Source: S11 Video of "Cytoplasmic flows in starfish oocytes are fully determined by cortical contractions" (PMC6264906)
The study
The authors combine live imaging, image analysis and hydrodynamic modelling in oocytes of the bat star Patiria miniata. They study how cell shape changes during meiosis I relate to cytoplasmic flow and to polar body formation. In this stage a surface contraction wave passes over the oocyte.

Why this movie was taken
To follow actin in an oocyte during the contraction wave. The oocyte was injected with mRNA for the utrophin CH domain fused to mEGFP, which labels actin filaments (white, brighter where there is more labelled actin), incubated overnight, then matured with 1-methyladenine. Single panel, one fluorescence channel; 2D fluorescence was taken on a confocal microscope. No inhibitor is mentioned for this cell. Oocytes are about 180 µm across; there is no scale bar. Frame interval and clock are not given, and many frames are repeats (about 462 distinct of 2310). The animal-vegetal axis is not marked.

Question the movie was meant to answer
How is actin distributed in the oocyte, and does its distribution change over the recording, and where?

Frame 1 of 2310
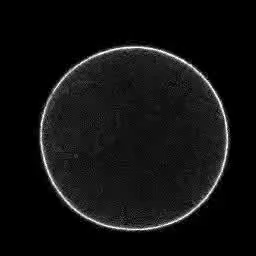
This bat star oocyte, about 180 µm across, carries its contractile machinery mainly in a thin shell: an actin cortex beneath the plasma membrane, surrounding a large, yolky cytoplasm. 1-Methyladenine releases the oocyte from prophase arrest by activating Cdk1-cyclin B. In other work on starfish oocytes, Cdk1 activity later falls as a gradient, and a band of Rho and myosin II activity sweeps from the vegetal to the animal pole, where the first polar body forms (PMC5636809). That band squeezes the cell and can drive cytoplasmic flow. The movie asks whether cortical filaments also redistribute during the wave, or whether the cell contracts with a fairly constant actin layer. The utrophin probe reports filament abundance, not tension or myosin activity.

For now the cortex looks mechanically quiet. The oocyte is nearly round, and labelled actin forms a thin, unbroken rim of similar strength all the way round, with no flattened or indented sector, no obvious actin-enriched band and no polar body. The interior is dim, and its fine texture is mostly compression. A round region against one side of the cortex is barely brighter than the rest, probably the still intact germinal vesicle, whose yolk-free contents hold more free probe. That would make this side animal.

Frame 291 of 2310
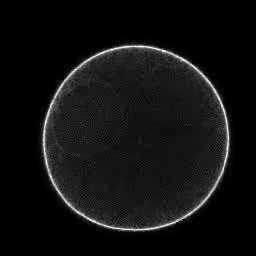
The oocyte is still before germinal vesicle breakdown. Its nucleus sits against one side of the cortex throughout the interval, roughly 75 µm across by comparison with the cell, right for a starfish germinal vesicle, with a faint, thin outline and an interior about 1.4 times as bright as the yolky cytoplasm. Because the starfish oocyte nucleus lies under the animal pole, this side is probably animal. The brighter interior probably reflects free probe in a yolk-free space rather than filaments.

In other starfish work, an Arp2/3-dependent actin shell forms transiently at the nuclear envelope and breaks it open (PMC7028370). The outline here stays close to the compression limit, far dimmer than the cortex, and does not build up, so that shell has probably not begun; a little actin at the envelope, or simply the edge of the brighter nucleoplasm, would explain it.

The cortex keeps a continuous, nearly even actin layer, with slight haze beneath it on the nuclear side. The oocyte becomes marginally rounder late on, but shows no travelling actin band, indentation or polar body, so the contraction wave has not visibly begun.

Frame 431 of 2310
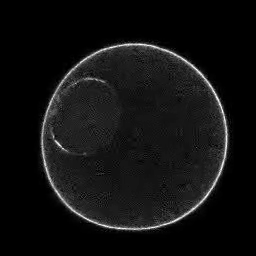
The germinal vesicle is starting to break down. Its envelope first becomes leaky: over the second half of the interval the nuclear interior brightens gradually from about 1.4 to 1.7 times the yolky cytoplasm, as expected if disassembling nuclear pores admit the probe, the first phase of breakdown described in starfish oocytes (PMC7028370). Then, late on, actin filaments assemble abruptly on the envelope as two thin arcs on opposite flanks of the nucleus, the brightest stretch approaching the cortex, while the side facing the cell centre stays weak. In other starfish work the Arp2/3-nucleated shell begins as a band of foci around the nuclear equator while the envelope is still intact (PMC7028370); two flanking arcs are what an optical section through such a band would show. The rupture itself is not resolved here.

The cortical actin remains continuous, but it is no longer quite even: beside the nucleus it weakens by about a fifth relative to the rest of the cortex, starting before the arcs appear. Local filament loss, perhaps triggered by material leaking from the nucleus, is a guess. No contraction wave is visible. The nucleus's off-centre position strengthens the case that this side is animal.

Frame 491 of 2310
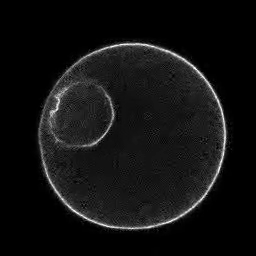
The actin shell now sweeps around the germinal vesicle. From the two flanking arcs, bright fronts advance along the envelope toward the cell centre and meet there to close the ring, while filaments already thin out behind them on the flanks. This fits a brief burst of Arp2/3 nucleation that starts as an equatorial band and spreads toward the poles; in other starfish work the membranes break as the shell spreads, so actin is probably opening the nucleus rather than following its rupture (PMC7028370).

As the shell brightens, the nuclear interior darkens almost to the level of the cytoplasm, then recovers. Shell filaments may briefly take up the free probe before more enters through the opened envelope. The envelope facing the cortex, which had only diffuse actin, crumples into bright, jagged folds partway through. The nucleus shrinks from roughly 74 to 60 µm across, so it has probably lost contents and tension.

The cortex beside the nucleus loses about half its actin signal and bows out slightly, whereas the rest of the cortex is unchanged, which argues against a general focus shift. This is local actin loss or softening, the first strong regional cortical change. No travelling cortical contraction is visible.

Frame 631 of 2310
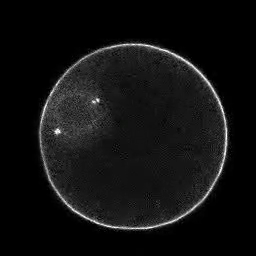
The germinal vesicle has now lost its actin shell, and the oocyte appears to be gathering the nuclear contents. The shell dissolved quickly, ring and folds together, leaving only local remnants on an otherwise diffuse nuclear region, as expected once Arp2/3 nucleation stops and filaments turn over.

Two compact actin foci then persist and brighten at opposite edges of the former nucleus, and one resolves into a pair. They are probably the Arp2/3-dependent patches that, in other starfish work, form around chromosomes and delay microtubule capture (PMC6080919); DNA is unlabelled, so leftover envelope actin remains possible. The foci draw closer, from roughly 64 to 50 µm apart, while a faint actin boundary between them contracts. This fits the disassembly-driven actin network that carries scattered chromosomes toward the animal-side spindle (PMC5788506), although its filaments are not resolved here.

The cortex beside the nucleus regains its actin only in part. Signal returns right over the nucleus, but to either side the layer still carries about two thirds of the signal found elsewhere, so the local thinning outlasts the shell. The oocyte stays round, with no contraction wave.

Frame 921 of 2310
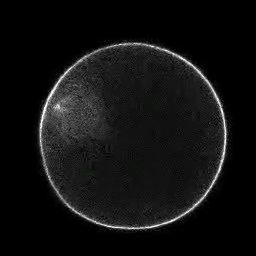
The oocyte is probably passing from actin-driven chromosome gathering to microtubule capture and spindle assembly. The two actin foci keep converging, from roughly 50 to about 25 µm apart, while the faint boundary between them contracts. This supports transport by a shrinking actin network. The foci then fade almost together, leaving only diffuse signal. In other starfish work, Arp2/3 patches around chromosomes dissolve in near synchrony, letting microtubules attach (PMC6080919); here DNA and microtubules are unlabelled, and cargo leaving the focal plane could contribute.

A fuzzier actin focus then appears on the cortical side of the former nucleus, 12–14 µm from the membrane, and persists. It probably marks actin around gathered chromosomes or the forming meiotic spindle, which further supports this side being animal.

Meanwhile the cortex builds an actin cap over this site. Its actin over the former nucleus climbs from below the level elsewhere to about 1.2 times it, while the flanks of the cap stay weaker than the rest of the cortex and the dim zone slowly widens. The cortex therefore becomes polarised long before any contraction; the oocyte is still round and the contraction wave has not visibly begun. Overall bleaching cannot explain a local rise.

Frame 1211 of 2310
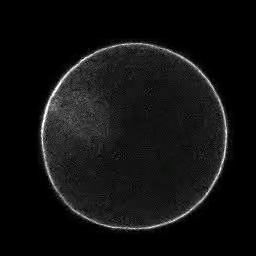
The oocyte is probably bringing its meiosis I spindle up to the animal cortex, where the first polar body should form. The actin focus first strengthens into a lumpy, briefly ring-like cluster about 10 µm beneath the membrane, then loses its bright core. The remaining hazy patch moves outward to about 6 µm, where it abuts the cortical actin. This fits chromosome-associated actin dissolving while spindle microtubules capture the chromosomes and the spindle is drawn to its cortical anchor. DNA and microtubules are unlabelled, so that link is inferred, and some of the fading could be focal drift.

The former nuclear region stays clearly brighter than the yolky cytoplasm and dims very little, so its yolk-poor contents have mixed only slowly with their surroundings.

The cortical actin cap stands out increasingly. At the animal pole it keeps its strength while the lateral cortex loses nearly a fifth of its signal, so the pole is now about 1.5 times as bright as the cortex a quarter of the way round. Within the cap the signal is slightly lower directly over the patch than beside it. The cap points to animal-pole specialisation, although bleaching may add to the decline elsewhere. No travelling contraction is visible yet.

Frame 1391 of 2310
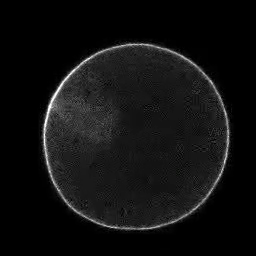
The oocyte is probably holding its meiosis I spindle at the animal cortex while cytoplasmic Cdk1 activity stays high, since the contraction wave, in other starfish work, needs that activity to fall (PMC5636809). The hazy patch stays against the same stretch of cortex throughout, growing no brighter and moving no deeper, as expected if the spindle is anchored there, although microtubules and DNA remain unlabelled.

The former nuclear region persists as a diffuse wedge that narrows toward the patch and broadens toward the cell centre, its inner edge lying about 5 µm deeper by the end. Its contents have mixed only partly with the yolky cytoplasm, suggesting little stirring so far. The wedge probably marks yolk-poor cytoplasm with more free probe, rather than an actin network.

Cortical actin remains continuous but strongly polarised: the animal cap is about 1.6 times as bright as the lateral and vegetal cortex, and the vegetal cortex, until now nearly as strong as at the start, fades by about a sixth. The contour beside the patch still looks slightly straighter. Cell size is nearly constant, and no actin band, travelling contraction or polar body is visible.

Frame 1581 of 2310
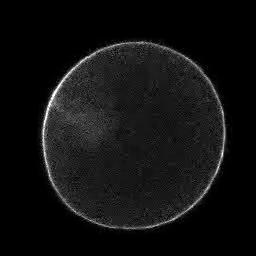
The oocyte is probably beginning the surface contraction wave, with its first shape change on the vegetal side, opposite the anchored patch. From about mid-interval the vegetal cortex draws inward, most clearly near the end. The cell shortens by about 2% roughly along its presumed animal-vegetal axis and widens very slightly across it, as expected if a nearly incompressible cytoplasm is displaced by local tension. Part of the movement is the whole oocyte shifting toward its animal side, and a tilt or focus change could contribute.

The moving vegetal cortex keeps nearly all of its actin, while the lateral cortex between it and the animal cap loses about a quarter of its peak signal. Actin therefore now lies in two stronger territories, the bright animal cap and the contracting vegetal side. Early shortening may come mainly from myosin II acting on existing filaments there, although myosin and Rho are unlabelled.

The actin patch stays against the animal cortex, consistent with a held spindle. The inner edge of the yolk-poor wedge moves only 2–3 µm nearer that cortex, too little to show strong cytoplasmic flow. No indentation or polar body is visible.

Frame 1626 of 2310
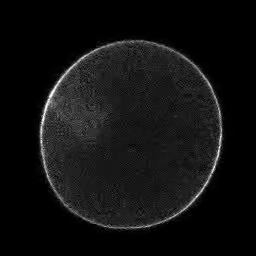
The surface contraction wave is gaining strength on the vegetal side. The cortex opposite the anchored patch keeps drawing inward and flattens over a broad arc, fastest late in the interval. The cell shortens by roughly another 1% along its presumed animal-vegetal axis and becomes slightly oval across it, as expected when vegetal tension displaces cytoplasm at nearly constant volume. The whole cell also shifts a couple of micrometres toward its animal side, but that alone would not flatten the vegetal contour.

Labelled actin gathers in the contracting vegetal cortex: its signal rises by about a tenth, while it falls on the lateral cortex and on the shoulders of the animal cap. A rise in one place while the rest dims is hard to blame on bleaching. In other starfish work actin filaments also accumulate first near the vegetal pole (PMC3832532). Filament gathering under Rho and myosin II, or new assembly, could produce it.

The patch remains at the animal cortex, and the inner edge of the yolk-poor wedge comes about 4 µm closer to it. Vegetal contraction is therefore probably pushing cytoplasm toward the animal pole. No polar body is visible.

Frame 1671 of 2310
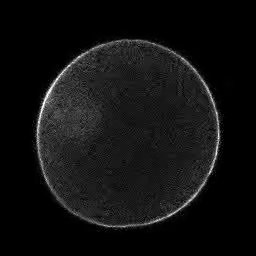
The contraction wave is starting to leave the vegetal pole. The vegetal arc stays flattened, and the straightened stretch reaches slightly onto one flank, where the cortex draws in late. Shortening along the animal-vegetal axis has stopped, and the whole cell drifts about 3 µm toward its animal side, mostly as a rigid shift.

The actin enrichment shows the move more clearly than the shape does. It slips off the vegetal pole to both sides, about three quarters of the way round from the animal pole, where the signal reaches 15–20% above its level before the wave, while it begins to drop at the vegetal pole itself. A symmetric pair of brighter stretches in section is what a ring of enriched cortex would give. The enrichment is modest and broad, so myosin acting on a largely existing layer could still supply most of the force; myosin is unlabelled. The shoulders of the animal cap keep losing signal.

The patch at the animal cortex stays put. The inner edge of the yolk-poor wedge comes another 3 µm closer to it and the wedge looks rounder, consistent with cytoplasm still moving toward the animal pole. No polar body is visible.

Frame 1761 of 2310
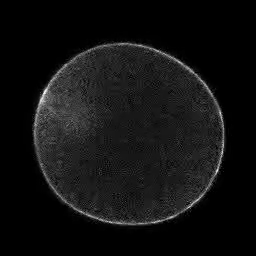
The contraction wave has now left the vegetal pole and is squeezing the oocyte's flanks. The flattened vegetal cortex bulges back out and rounds up, while the straightest stretches now lie on both flanks, close to the equator. Opposite walls probably belong to one ring of Rho-driven myosin II tension cut in cross-section, although neither is labelled. The earlier shape change reverses: the cell lengthens by about 5% close to its animal-vegetal axis and narrows by about 5% across it, as expected when a ring displaces nearly incompressible cytoplasm toward both ends.

A modest actin band travels with the ring. On both flanks the cortex that is straightening rises 5–10% above its pre-wave level, while the relaxing vegetal pole behind it falls about 7% below. Ahead of it the animal cap is being dismantled, losing roughly 30% of its signal on either side of the patch. Because signal rises in one zone and falls in others, general dimming cannot explain the pattern.

The actin-rich patch holds its place at the animal cortex. The wedge's inner edge moves about 7 µm toward the animal side relative to the cell's centre, and about 2 µm nearer the animal cortex, so animal-ward flow is slowing. No polar body is visible.

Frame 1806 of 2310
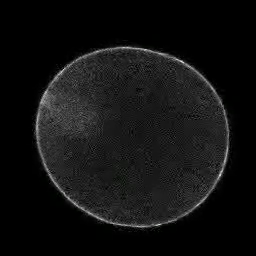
The contraction wave is travelling up the oocyte's flanks toward the animal pole. The straightest stretch shifts roughly 20–30 µm toward the anchored patch on both flanks, sharpest on the flank that led before, where the cortex becomes almost flat. The symmetry fits one ring rising around the animal-vegetal axis.

Behind the wave, the vegetal cortex loses its remaining flat facets and bulges out smoothly. The cell lengthens by about another 2% along its presumed animal-vegetal axis and narrows slightly across it. Tension has probably been released vegetally as Rho and myosin II activity moved on, letting displaced cytoplasm push that pole outward.

The actin enrichment keeps pace: the signal climbs back to its pre-wave level just animal of the equator, while it falls further on the vegetal side. The animal cap reaches its weakest, about a third below its pre-wave level, and the bright spot at the pole itself fades too. In other starfish work, tension at the animal pole drops before the polar body bulges (PMC3832532); loss of cap actin would suit such softening, though tension is not measured here.

The patch remains in place. The wedge has stopped approaching the animal cortex, so animal-ward flow has stalled. No polar body is visible.

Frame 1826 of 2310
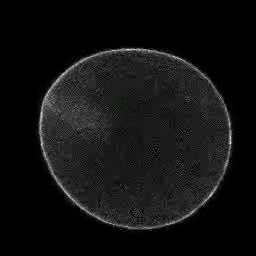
The contraction wave is closing in on the animal pole, and the cytoplasmic flow now reverses. The cortex on both sides of the anchored patch straightens progressively, leaving the patch at a blunt corner. A ring of Rho-driven myosin II tension narrowing around a pole that resists or bulges would produce this shape, though stiffer anchored cortex could contribute.

The yolk-poor wedge stretches away from the cortex: its neck beneath the patch thins and its inner edge moves about 4 µm deeper, both relative to the animal cortex and relative to the cell's centre, even after allowing for a 2–3 µm drift of the whole cell. After having been pushed toward the animal pole, cytoplasm is now driven the other way, probably by animal-side contraction pushing it toward the relaxed vegetal half. The patch does not follow, as expected for a cortically held spindle.

Cortical actin starts to return on the animal side as the ring arrives: the straightened stretches gain several per cent over the interval, while the vegetal cortex stays low. The pole itself is still near its weakest. No polar body is visible.

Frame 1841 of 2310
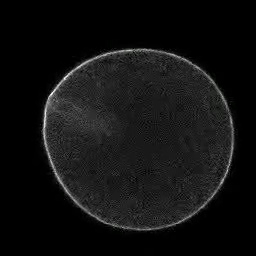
The contraction wave is converging on the animal pole, and the cortex there is rebuilding the actin it lost. The cortex on both flanks of the anchored patch straightens further, sharpening the blunt corner into a distinct angle. Labelled actin brightens along these stretches by nearly a tenth, with two short bright segments on one flank, one of them right beside the corner, while the vegetal cortex stays thinner and dimmer. The rise marks the arrival of the same modest enrichment that accompanied the ring up the flanks. Contraction may be compacting existing filaments, or Rho may be promoting new assembly through formins. Neither is resolved, and an in-focus, steeper membrane could add brightness.

The animal corner moves inward about 4 µm while the vegetal edge moves outward about 2 µm, so the cell shifts and shortens slightly, by about 1%. The yolk-poor wedge narrows, fades and extends another 3–4 µm toward the cell centre beyond that shift, supporting continued flow away from the animal cortex. The patch stays at the corner, consistent with a held spindle. No polar body is visible.

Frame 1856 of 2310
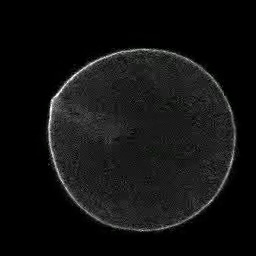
The contraction wave is now tightening around the animal pole, and the spindle site is beginning to stand out from the cortex beside it. The cortex on both flanks of the corner stays taut and straight. Then, at the very end, one flank dips inward right beside the corner, leaving a small shoulder a few micrometres wide. It may be the first sign of polar body bulging, but nothing has pinched off, and the notch is too recent to be sure it lasts. In other starfish work the protrusion forms at normal size even when the wave is suppressed, so it is probably driven locally at the spindle site rather than squeezed out by the wave (PMC5636809); local softening of the cortex over the spindle may help (PMC3832532).

Labelled actin is now stronger, and more evenly so, along both flanks and at the corner, while the vegetal cortex stays thinner and dimmer. The short bright segments did not persist, so the regional rise is the sounder result.

The animal corner moves inward about 4 µm and the vegetal edge outward 1–2 µm, so the cell again shortens by 1–2%. The inner edge of the faint, elongated yolk-poor wedge moves about 6 µm deeper relative to the animal cortex, the fastest advance so far.

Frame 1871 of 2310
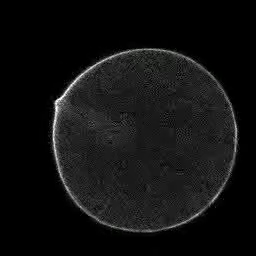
The polar body site now looks like a real protrusion: the notch persists and deepens, and late in the interval the opposite flank also turns slightly concave beside the corner. That leaves a nub roughly 10 µm wide, standing about 4 µm proud. Other starfish work separates two processes here: protrusion still occurs when the wave is suppressed by blocking myosin II, whereas pinching off needs Rho and myosin activity (PMC5636809). The nub is therefore probably pushed out locally over the anchored spindle while the wave's ring contracts around it, though spindle, Rho and myosin are unlabelled. The nub remains broadly open to the cytoplasm, so no polar body has been cut off.

Labelled actin stays stronger on the nub and both flanks than on the vegetal cortex, and is still rising at the nub, with a little haze beneath it. The flanks move inward about 4 µm, slightly more than the tip, while the vegetal edge moves out 1–2 µm; the cell shortens by another 1–2% and widens slightly across. The yolk-poor wedge fades near the nub, and its inner edge lies about 4 µm deeper relative to the animal cortex, consistent with continued flow.

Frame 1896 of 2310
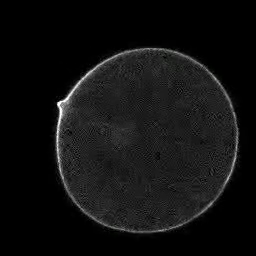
The contraction wave keeps closing on the animal pole while the polar body site becomes a sharper bulge. The cortex dips inward on both sides of the nub, so it ends as a peaked cap standing about 6 µm proud. This persistence makes a brief ripple unlikely. In other starfish work, actin and tension build up at the base of the bulge as the top softens (PMC3832532); the inward dips would fit that, with the ring constricting the base rather than creating the bulge. The base remains open, with no actin line across it, so cytokinesis has not cut off a polar body.

Labelled actin strengthens progressively on the nub and adjoining flanks, more steeply than at any earlier stage of the wave, while the vegetal cortex stays thin and dim. Filament compaction or new assembly could both contribute, as could folded membrane at the tip.

The animal flanks retreat another 3–4 µm and the vegetal edge advances about 1 µm, shortening the cell by about 2% and widening it slightly across. The yolk-poor material now looks like a faint patch separated from the nub, its inner edge about 3 µm deeper relative to the animal cortex, supporting continued but slowing flow away from it.

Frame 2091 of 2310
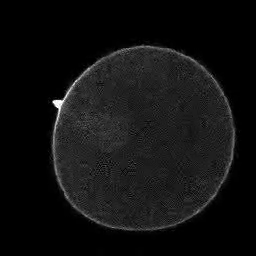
The contraction wave has probably ended at the animal pole, where the bulge has become a candidate first polar body. The nub first fills with labelled actin and then lengthens to roughly 8–10 µm, changing little after mid-interval. The cortex beneath it smooths into a nearly continuous contour, as expected if a Rho-myosin II ring has closed under the outer spindle pole. Strong signal at the base hides any remaining bridge, so complete cytokinesis is not shown, and chromosomes are unlabelled.

The animal flanks lose their concavity and round out, while their extra actin fades toward the vegetal level, leaving the nub as the only strong enrichment. Tension there has probably relaxed, with filaments disassembling or spreading; overall dimming may include bleaching.

The yolk-poor patch broadens and ends closer to the animal cortex, beyond the cell's 3–4 µm drift. Cytoplasm may be flowing back as the animal side relaxes, but the signal is faint and mixing or focus could contribute.

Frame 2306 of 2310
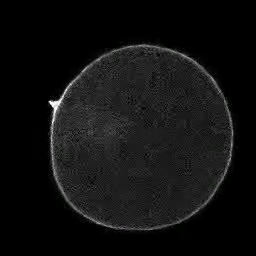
The oocyte has settled after its first contraction wave and has probably entered the gap before meiosis II, in which Cdk1 rises again without an interphase; no second wave is evident. The cell keeps its size and nearly round shape, apart from a rigid drift of about 2 µm toward the animal side. The candidate polar body stays attached and rich in actin at roughly 8–10 µm, but its outer face becomes notched, its body narrows and its base flares along the cortex. It may be losing volume, remodelling its filaments or pressing against the vitelline layer, though tilt could contribute. Separation remains unproven.

The cortex on one side of the nub gradually straightens and ends with a slight shoulder, so the smooth recovery I described is not complete; residual local tension is possible. Cortical actin is continuous, modestly stronger beside the nub. The yolk-poor patch stays faint and broad, with no clear flow.

Across the movie, cortical actin was not constant. An animal cap formed well before the wave and was lost as the wave approached; a modest enrichment, some 5–20% above pre-wave levels on the vegetal side and flanks, travelled with the contraction and ended in strong actin at the animal pole and nub. That favours a travelling ring of regulated contractility that also gathers or assembles filaments.

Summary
The oocyte carries a thin cortical actin shell, nearly even at the start (frame 1), and builds temporary actin structures around its nucleus during meiosis I. As the germinal vesicle broke down, probe leaked in (about 330–420), then an actin shell spread from the nuclear flanks, closed and vanished (about 413–530). Two foci converged and faded, and a new focus moved to the cortex (about 500–1211), probably bringing chromosomes and spindle to the animal pole; neither was labelled. Meanwhile the cortex beside the nucleus lost about half its actin (361–491), and the animal pole then built a bright cap (about 700–1391).

The contraction wave flattened the vegetal side (about 1500–1671), squeezed both flanks (1671–1806) and converged on the animal pole (1806–1896). Yolk-poor cytoplasm moved toward the animal cortex by about 12 µm (1481–1761), then back by about 20 µm (1806–1896). A travelling ring of Rho-driven myosin II tension, known from other starfish work (PMC5636809), would explain this. An actin-rich nub, the candidate first polar body, rose as the wave arrived and persisted (1857–2306). In other work such protrusion does not need the wave, though pinching off needs myosin (PMC5636809). Separation was not shown. Times are frame numbers because no clock is given.

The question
Labelled actin lies mainly in a thin, continuous cortex, and its distribution changes both inside and at the surface; the movie answers this clearly. Inside, the nuclear shell and foci come and go (about 413–1211). At the surface there are three changes. First, an animal cap forms, reaching at least 1.6 times the lateral signal (631–1391). Second, a modest enrichment travels with the contraction: signal rises about 10% above its pre-wave level vegetally (1601–1661), about 15% beside the vegetal pole (about 1700) and 5–10% near the equator (about 1745), and regains its pre-wave level animal of the equator (about 1813). Ahead of it the cap loses about a third of its signal (1626–1806). Third, actin returns to the animal side and stays in the nub (1826–2306). Vegetal-first, then animal, accumulation is reported in other starfish work (PMC3832532), and a companion two-label movie of this study shows myosin rising with actin. The travelling band is weak beside the shape change, so regulated motor activity probably supplies much of the force. Overall dimming, focus, tilt, near-saturated cap signal and a single optical section limit exact values. The animal pole is inferred from the nucleus and nub.

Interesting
1. Cortex beside the nucleus began to lose actin before the nuclear shell appeared, and a dim zone then widened slowly while a bright cap grew inside it (361–1391). Material leaking from the nucleus, such as Cdk1-cyclin B, might remodel the cortex as it spreads. The pattern is clear; the cause is a guess. Image a Cdk1 sensor with actin and a membrane reference, and displace the nucleus.

2. The animal cap was dismantled before the contraction reached it, then rebuilt (1626–1896). This could soften the pole before the polar body forms; in other work tension there falls before bulging (PMC3832532). Timing is clear in this cell; the mechanical role is a guess. Image volumes with a membrane marker, and measure tension while stabilising actin locally.

3. Actin stayed high in the nub after the flanks faded, and its tip became notched (1896–2306). The polar body may keep its own assembly or turn filaments over slowly. Persistence is certain; the cause is open, and folded membrane could add signal. Compare with a membrane marker, measure actin FRAP, and inhibit formins or Arp2/3 after extrusion.

